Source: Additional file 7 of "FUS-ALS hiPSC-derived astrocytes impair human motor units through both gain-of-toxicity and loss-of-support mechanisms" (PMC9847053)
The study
The authors make motor neurons and astrocytes from human induced pluripotent stem cells of ALS patients with FUS mutations and from gene-corrected (isogenic control) lines. They culture them with myotubes from a healthy donor's primary myoblasts in microfluidic devices, where microgrooves separate the motor neuron/astrocyte compartment from the myotube compartment, and test how astrocytes affect neuromuscular junctions.

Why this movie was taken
It is one of a set comparing neuromuscular junction function between cocultures. Here both motor neurons and astrocytes are P525P, the gene-corrected control of the P525L line. At day 28, one week after astrocytes were added, myotubes were loaded with the calcium dye Fluo-4 (green, brighter when calcium rises). Potassium chloride (50 mM) was applied to the motor neuron/astrocyte compartment while the myotubes were recorded by confocal microscopy (10X objective). One panel, 51 frames; frame interval, scale and the frame of KCl addition are not given. A direct-stimulation myotube control is listed as a separate file.

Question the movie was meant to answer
Does calcium in the myotubes change when the motor neuron/astrocyte compartment is stimulated, and if so, when and in which cells?

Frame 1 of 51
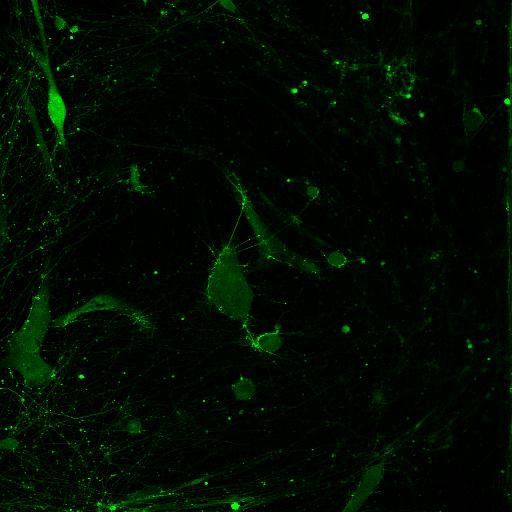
The myotube compartment holds the receiving half of a human motor unit: skeletal muscle cells, with motor neuron axons that reach them through the microgrooves while the neuronal somata stay on the far side. Normally, depolarised motor neurons fire, their terminals release acetylcholine, and nicotinic receptors depolarise the muscle membrane. Voltage-sensing Cav1.1 channels then open ryanodine receptors, and calcium floods out of the sarcoplasmic reticulum. Because KCl is applied only to the neuron/astrocyte side, a myotube Fluo-4 rise would argue for transmission along these axons, provided no potassium leaks across. Here both neurons and astrocytes carry the gene-corrected FUS, so this is a reference for healthy coupling.

Most muscle cells now appear to be at low resting calcium: the broad, sac-like and elongated cells have dim, even Fluo-4 signal. One spindle-shaped cell is clearly brighter, from higher calcium, heavier dye loading or thickness; a single frame cannot say which. Fine, beaded processes, probably axons, form a dense mesh on one side of the field and gather on the surfaces of several muscle cells, so contact is plausible, though functional synapses are not shown. Small round bright bodies are probably debris or dying cells. Whether KCl has been added yet is unknown; this frame serves as the provisional baseline.

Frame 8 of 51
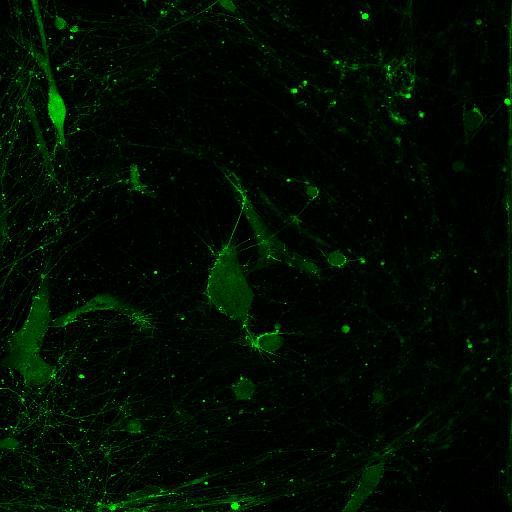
The motor axons begin to raise their calcium at the end of this interval, while the muscle has not yet clearly answered. From frame 6 to frame 8 the shafts and beads of the fine mesh brighten by roughly a sixth across the field, and thin axon branches that were barely visible appear between the muscle cells. Compact round bodies in the same plane change by only a few percent, so a focus shift does not explain it. Depolarised axons opening their voltage-gated calcium channels is the likely cause, and this may be the first sign that KCl has reached the neurons, although spontaneous axonal firing could look the same.

The large sac-like cells and the curved myotube change little, and no cell shortens or pulls on its attachments. The branching cell, which carries many axons, regains the brightness it had in frame 1 but makes no abrupt jump. The bright spindle-shaped cell holds a steady signal, so it was not caught at the peak of a short transient; heavier dye loading, greater thickness or a chronically raised calcium level fit better.

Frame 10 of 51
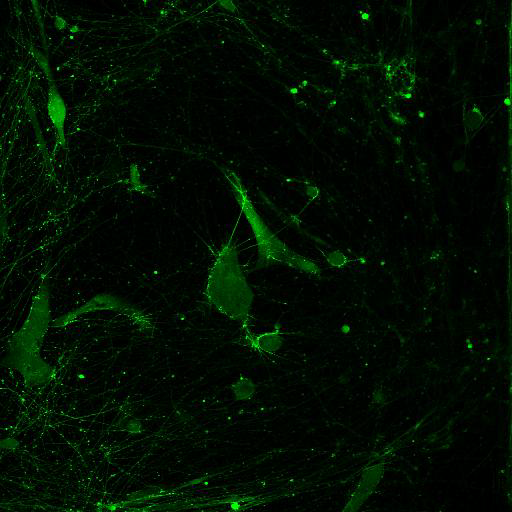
The axons and one myotube now raise calcium together. The axon mesh steps up again across the whole field, reaching about 40% above its level in frames 3 to 6, while the brightest compact bodies change only slightly, so this is mainly calcium entering depolarised axons. By frame 10 the elongated, branching cell beside the large central sac-like cell has more than doubled its Fluo-4 signal along its whole visible length. A rise filling the cell within one frame, with no visible wavefront, fits depolarisation spreading along the myotube and triggering sarcoplasmic reticulum release. Coming with the axonal rise and under a cover of beaded axons, it is a good candidate for transmission. In companion recordings from this study the axons also brighten at about frames 9 to 11, so KCl probably arrives here, though the movie does not mark it.

The central sac-like cell rises only slightly and the curved myotube and most others stay dim. When a companion culture had its myotubes stimulated directly, brightening swept over the whole field, so a strong potassium leak is unlikely here. The bright spindle-shaped cell dims instead, most clearly along its long process. That weakens my preference for heavy loading: it probably held raised calcium that is now being cleared.

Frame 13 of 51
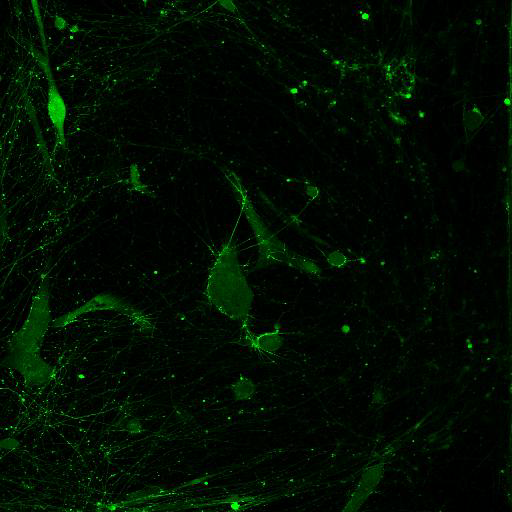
The branching myotube is clearing its calcium: Fluo-4 falls along its whole length from frame 10 and is close to the resting level by frame 13. A rise within one frame followed by a fall over about three suggests brief sarcoplasmic reticulum release followed by pumping. Human myotubes contain little SERCA and clear calcium more slowly than adult fibres (PMC4545874), and Fluo-4's own buffering may prolong the fall further. The cell keeps its shape, so no contraction is visible.

The curved myotube joins in at frame 11: its body brightens by roughly a quarter within one frame and stays there, a modest, held rise rather than a brief transient. The spindle-shaped cell reverses its decline, its body and long process both bright again at frame 12. Fall and recovery point to fluctuating calcium, so steady elevation or heavy loading is not a sufficient explanation.

The axon mesh remains about a third above its early level, so the motor axons are still active or still depolarised. One cell recovers while two others rise and the sac-like cells stay dim, which argues against a uniform potassium leak or focus shift. Separate axonal inputs could drive this asynchrony, but so could the muscle cells' own excitability.

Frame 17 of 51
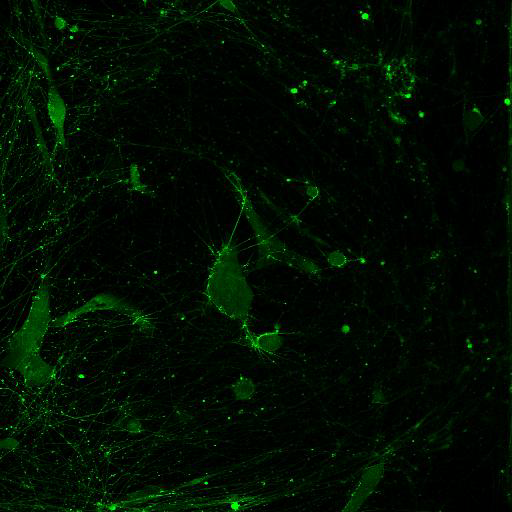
The spindle-shaped cell is now clearing its calcium: Fluo-4 drops most between frames 13 and 14, its long process fades almost at once, and the body then declines more slowly to a little over half its peak by frame 17. The steep early fall suggests that release stopped abruptly while pumps took over. The process may empty faster because it has more membrane per volume. The body levels off still brighter than its neighbours, so part of its brightness is probably dye loading or thickness, but much of what it showed in the first frames was raised calcium.

The branching myotube settles at rest without a second transient, while the curved myotube keeps its modest elevation of about a third over its early level. The sac-like cell beside it begins to brighten at frames 16 to 17, by little more than a tenth. The axon mesh stays raised by about a third and climbs slightly again, so presynaptic calcium is still available to drive release. Muscle cells under the same active mesh therefore respond very differently, which fits either uneven synapses or uneven muscle excitability.

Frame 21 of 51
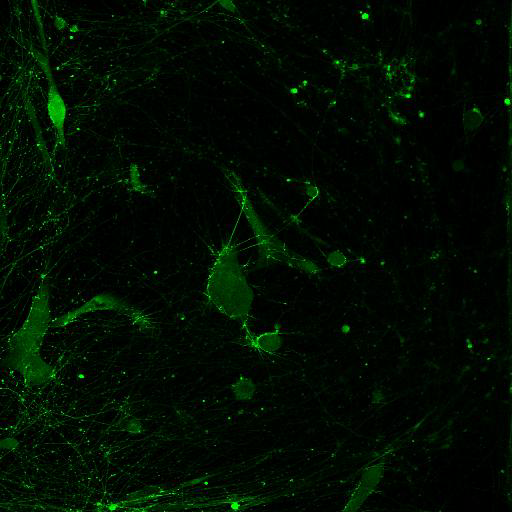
Three muscle cells now release calcium one after another while the axons are still active. The curved myotube fires first: at frame 18 its body brightens by up to about half within one frame, along its whole length, and then starts to fade. The sac-like cell beside it peaks in the same frame, by only about a fifth, and part of that could come from axons lying on it. The branching myotube follows at frames 19 to 20, about nine frames after its first rise and with a smaller peak, and is already fading by frame 21. The spindle-shaped cell stays low through frame 20, then its body and long process light up together within one frame. Such abrupt, cell-wide rises fit membrane depolarisation triggering sarcoplasmic reticulum release, and the branching cell's smaller second peak could reflect a partly refilled store.

The axon mesh is at its high level at frame 18 and has begun to fade by frame 21, so these rises come late in the axonal response. The branching cell leads the spindle cell by about two frames in both rounds. A shared, bursting axonal input could produce this, but independent spontaneous rhythms could too, and two rounds are too few to decide. The central sac-like cell shows no clear transient of its own.

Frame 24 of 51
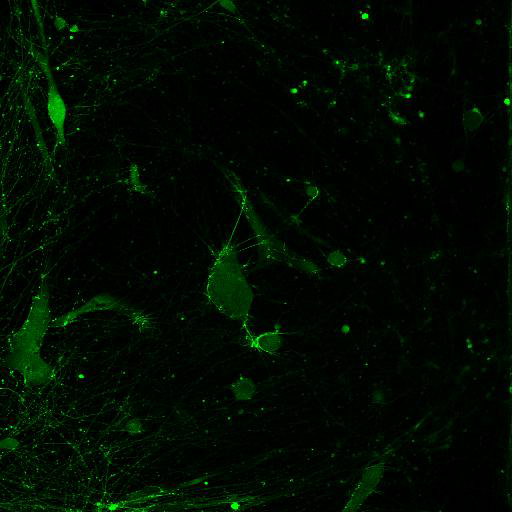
The muscle cells are now handling their calcium rises differently. The branching myotube keeps clearing, with Fluo-4 falling along its length to near rest by frame 24, and the curved myotube loses both its peak and the elevation that preceded it, returning to its early level by frame 24. Calcium removal therefore still works in both.

The spindle-shaped cell instead holds calcium high through frames 22 and 23, and by frame 24 its body has dimmed only modestly. Its previous peak collapsed within a frame, so slow clearance alone does not explain this longer plateau; continued or repeated excitation, or sustained calcium entry, is more likely. Axonal input or the cell's own excitability could supply it.

The axon mesh falls back to about its starting brightness by frame 24, after some fifteen frames raised. Compact bodies also dim, so a focus change contributes, but axonal calcium is probably subsiding as well. That two myotubes come to rest as the axons do fits a drive from the axons; the spindle cell, staying high, does not follow them. The sac-like cells show no new clear rise.

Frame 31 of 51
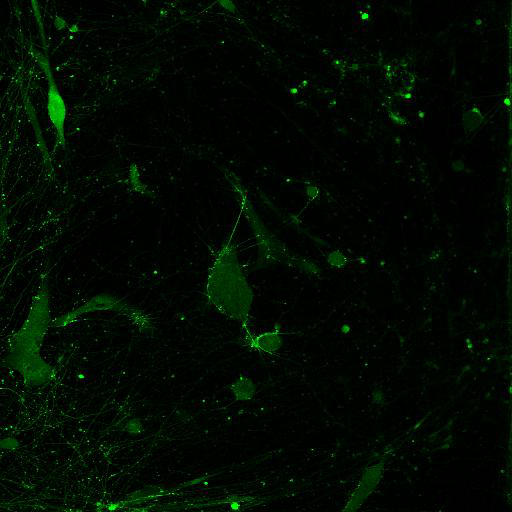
The active muscle cells now separate: the spindle-shaped cell keeps its calcium high while the branching and curved myotubes are silent. The spindle's Fluo-4 does not continue the modest fall seen at frame 24; its body fluctuates around the same high level to frame 31, with no abrupt collapse like that at frame 14. A plateau of about ten frames needs continuing calcium supply, probably from repeated depolarisation or sustained entry, perhaps with clearance too slow to keep up.

The axons go on losing calcium: from frame 24 to 31 the mesh dims by a further seventh or so while compact bodies keep their brightness, so this fall is less likely to be focus. The spindle cell's plateau therefore outlasts the axonal response, which makes its own excitability or calcium entry a better explanation than prolonged axonal drive.

The branching myotube shows no third transient near frame 28, when its earlier nine-frame spacing would predict one. This weakens my frame 21 idea of a regular rhythm, but it would be expected if its rises depended on an axonal drive that has now subsided. The sac-like and curved myotubes stay quiet.

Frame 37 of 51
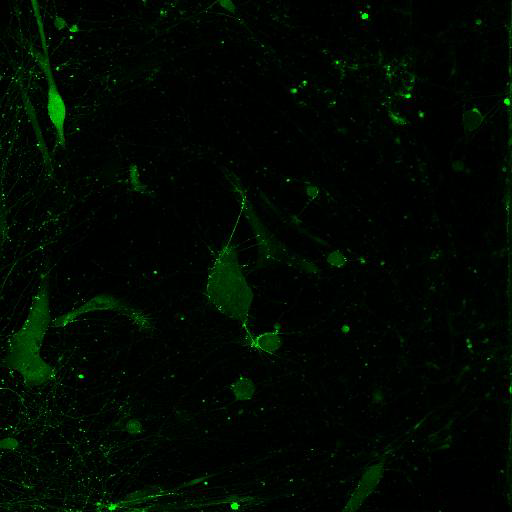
The spindle-shaped cell goes on holding its calcium high: its body and long process stay bright from frame 31 to 37, with no collapse like the one at frame 14. The plateau has now lasted about sixteen frames since the rise at frame 21. One emptying of the sarcoplasmic reticulum would be unlikely to sustain it, so calcium is probably being resupplied by lasting depolarisation or by entry across the plasma membrane, such as store-operated entry. This cell was also high for the first several frames, so prolonged elevation may be one of its own recurrent states rather than a response to KCl.

The branching myotube stays at rest for well over its earlier nine-frame gap, further weakening a regular rhythm. The sac-like and curved myotubes remain quiet. The axon mesh looks fainter, but some small round cells now show sharper rims, so slight focus drift is a safer reading than falling axonal calcium.

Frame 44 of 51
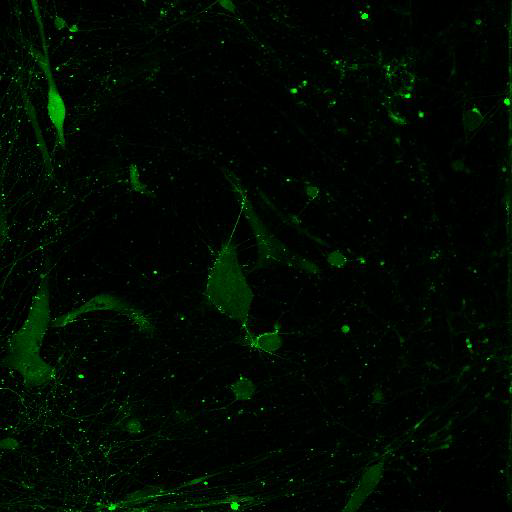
The spindle-shaped cell still holds its calcium high, in balance between supply and removal: its body and long process show no collapse or new step from frame 37 to 44, about twenty-three frames after the rise at frame 21. This outlasts the elevated stretch visible at the start, although that one began before the recording, so I cannot say it is a new kind of state.

The cell neither shortens nor pulls on its attachments despite this calcium. Its contractile apparatus may be immature, or calcium may sit below the level needed for contraction, since Fluo-4 reports submicromolar rises. Its slim, single-bodied form also leaves open that it is a poorly fused muscle cell or another cell type, which would make it weak evidence for neuromuscular transmission.

The branching, sac-like and curved myotubes stay at rest. If KCl arrived around frames 7 to 10, as the axonal rise suggests, it does not produce sustained activation across the muscle in view. Axons and compact bodies brighten together slightly after frame 38, so a focus change rather than a new axonal response is the likely cause.

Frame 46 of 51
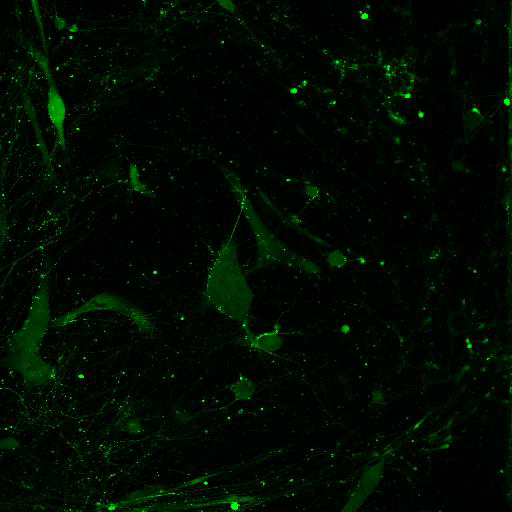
The spindle-shaped cell may be starting to come off its long calcium plateau. Its body and long process are still bright at frame 45, then both dim modestly by frame 46, though the body stays well above its neighbours. If real, this means removal by SERCA and plasma-membrane pumps is beginning to outpace supply. It is much shallower than the collapse at frame 14, so release has not clearly shut off.

A focus change is the safer reading for part of this. The sac-like cell on the same side as the spindle also dims, the central sac-like cell holds steady, and axon beads, fine processes and compact round bodies sharpen and brighten over the rest of the field. Bodies that do not fire should not brighten with calcium, so the sharper beads are weak evidence for renewed axonal calcium entry.

The branching myotube looks marginally brighter at frame 46, too little to call a third transient. The curved myotube stays at rest, so there is still no field-wide muscle response.

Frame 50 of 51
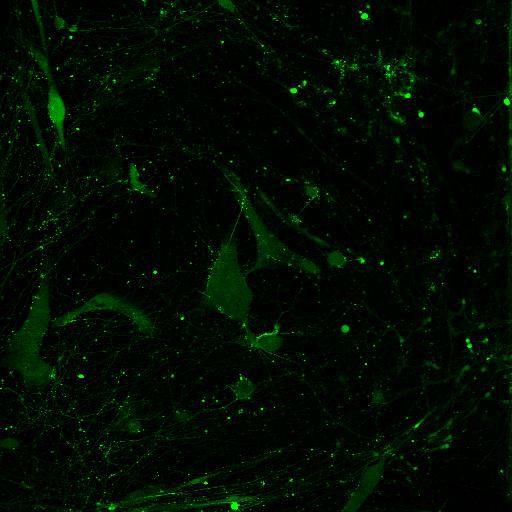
The spindle-shaped cell sits lower on its calcium plateau and keeps sliding gently: its body dims slightly further from frame 47 to 50, and its long process is now near the faint level of its low state around frames 15 to 20. The body is still well above that state, so release has not shut off as it did at frame 14. The sac-like cell on the same side dims by a similar fraction since frame 44, so the focus shift begun by frame 46 could explain much of the body's fall. A slow decline in which removal gains on supply remains possible but is not secure.

The branching myotube is marginally brighter, with none of the abrupt, cell-wide rise of its two earlier transients, and compact bodies and axon beads around it brighten too. The central sac-like and curved myotubes remain quiet and keep their shape.

Near the end, clear calcium changes have appeared in three muscle cells, with different time courses, and in the axon mesh. The branching and curved cells responded while axonal calcium was raised, which favours axonal input; the spindle cell was active before it and stayed high after it. Without a block of acetylcholine receptors, the movie cannot assign any response to neuromuscular transmission with certainty.

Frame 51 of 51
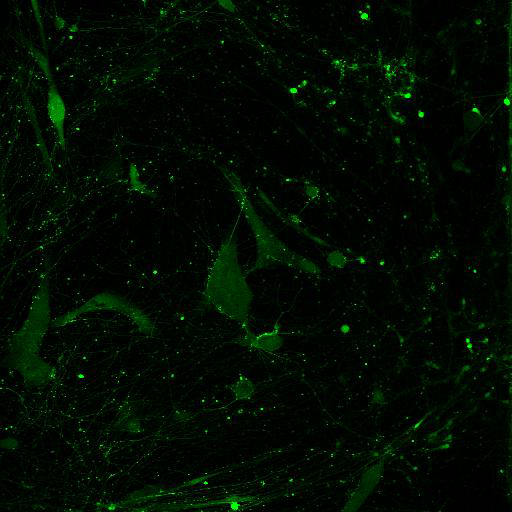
The muscle cells did not visibly change state over this last step. The spindle-shaped cell is only slightly dimmer than at frame 50, its body still clearly above its low state, while the branching, sac-like and curved cells stay near rest. The recording ends before the spindle cell clearly shuts off its supply, so the full length of this second elevation, about thirty frames so far, is unknown.

Across the movie, the axon mesh raised its calcium from about frame 7 and lost it again from about frame 20. While it was raised, the branching myotube gave two brief, cell-wide rises and the curved myotube a modest held rise topped by one sharp transient; these are the best candidates for transmission followed by depolarisation-triggered sarcoplasmic reticulum release. The spindle cell instead alternated between long elevated and low states, which probably needs sustained entry or repeated release. Most muscle cells never responded clearly, so even with gene-corrected neurons and astrocytes, muscle activation in this field is sparse although axonal activation was widespread. Silent cells may lack functional synapses, or be too immature to respond: only about half of human myotubes answered direct electrical stimulation in one study (PMC4545874).

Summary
In this human motor unit model, motor neuron axons pass through microgrooves to muscle cells, where released acetylcholine should depolarise the membrane and trigger sarcoplasmic reticulum calcium release. Fluo-4 shows both sides. The axon mesh raises its signal across the field from frames 7 to 10, to about 40% above its early level, while the brightest compact bodies hardly change, so this is mainly axonal calcium. It stays up to about frame 19 and returns to its starting level by about frame 24, partly helped by focus drift.

Muscle activity within this window is sparse and asynchronous. The branching myotube more than doubled its signal at frame 10 and rose again, less, at frames 19 to 20, each largely cleared within three to five frames. The curved myotube stepped up at frame 11, peaked sharply at frame 18 and was back at rest by frame 24. The spindle-shaped cell began high, dipped, recovered at frame 12, fell sharply at frame 14, rose at frame 21 and stayed elevated. Its slow dimming after frame 44, and the brightening of beads elsewhere, accompany a focus shift and are not secure calcium changes. The sac-like cells gave at most small rises, and no cell visibly contracted. Times are frame numbers because the interval is unknown.

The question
Yes for a few cells, with the cause inferred rather than shown. The KCl frame is not given, but the field-wide axonal rise, at nearly the same frames as in companion recordings, suggests that KCl acted around frames 7 to 10. The branching myotube (frames 10–13 and 19–24) and curved myotube (frames 11–23) changed calcium during the axonal response and were quiet before and after it, so transmission is the leading explanation. The spindle-shaped cell was high from frame 1 and stayed high after the axons subsided, so its activity is poor evidence for transmission, and its identity as a myotube is uncertain. In the companion recording of directly stimulated myotubes, brightening sweeps the field and more than doubles the signal; here most muscle stayed near rest, which argues against a strong potassium leak. Spontaneous myotube activity remains possible, since it occurs without neurons in a related human model (PMC13759529), and receptors were not blocked here.

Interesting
1. Axonal activation was widespread but muscle activation was sparse. Beaded axons also lie on cells that stayed silent, including the central sac-like cell, so contact may not mean functional transmission. I am confident of the mismatch and unsure of its cause. Local acetylcholine, tubocurarine, and presynaptic and bungarotoxin staining after imaging could separate absent receptors, weak release and poor excitability.

2. The active cells handle calcium differently: brief transients in the branching cell, a held rise with one sharp peak in the curved cell, and a long plateau in the spindle cell that outlasts the axonal response. This could reflect different maturity, calcium entry or cell type. Confidence is high for the difference, low for its cause. Fast imaging with ryanodine receptor or store-operated entry blockers, then myosin and desmin staining of the same cells, would test this.

3. In the second round the curved, branching and spindle cells rose in turn, at frames 18, 19 and 21, and the branching cell had also led the spindle cell by about two frames in the first. A shared, bursting axonal input is possible, but chance is likely enough that confidence is low. Longer paired recordings with optogenetic motor neuron stimulation and tetrodotoxin in the neuronal compartment would test it.

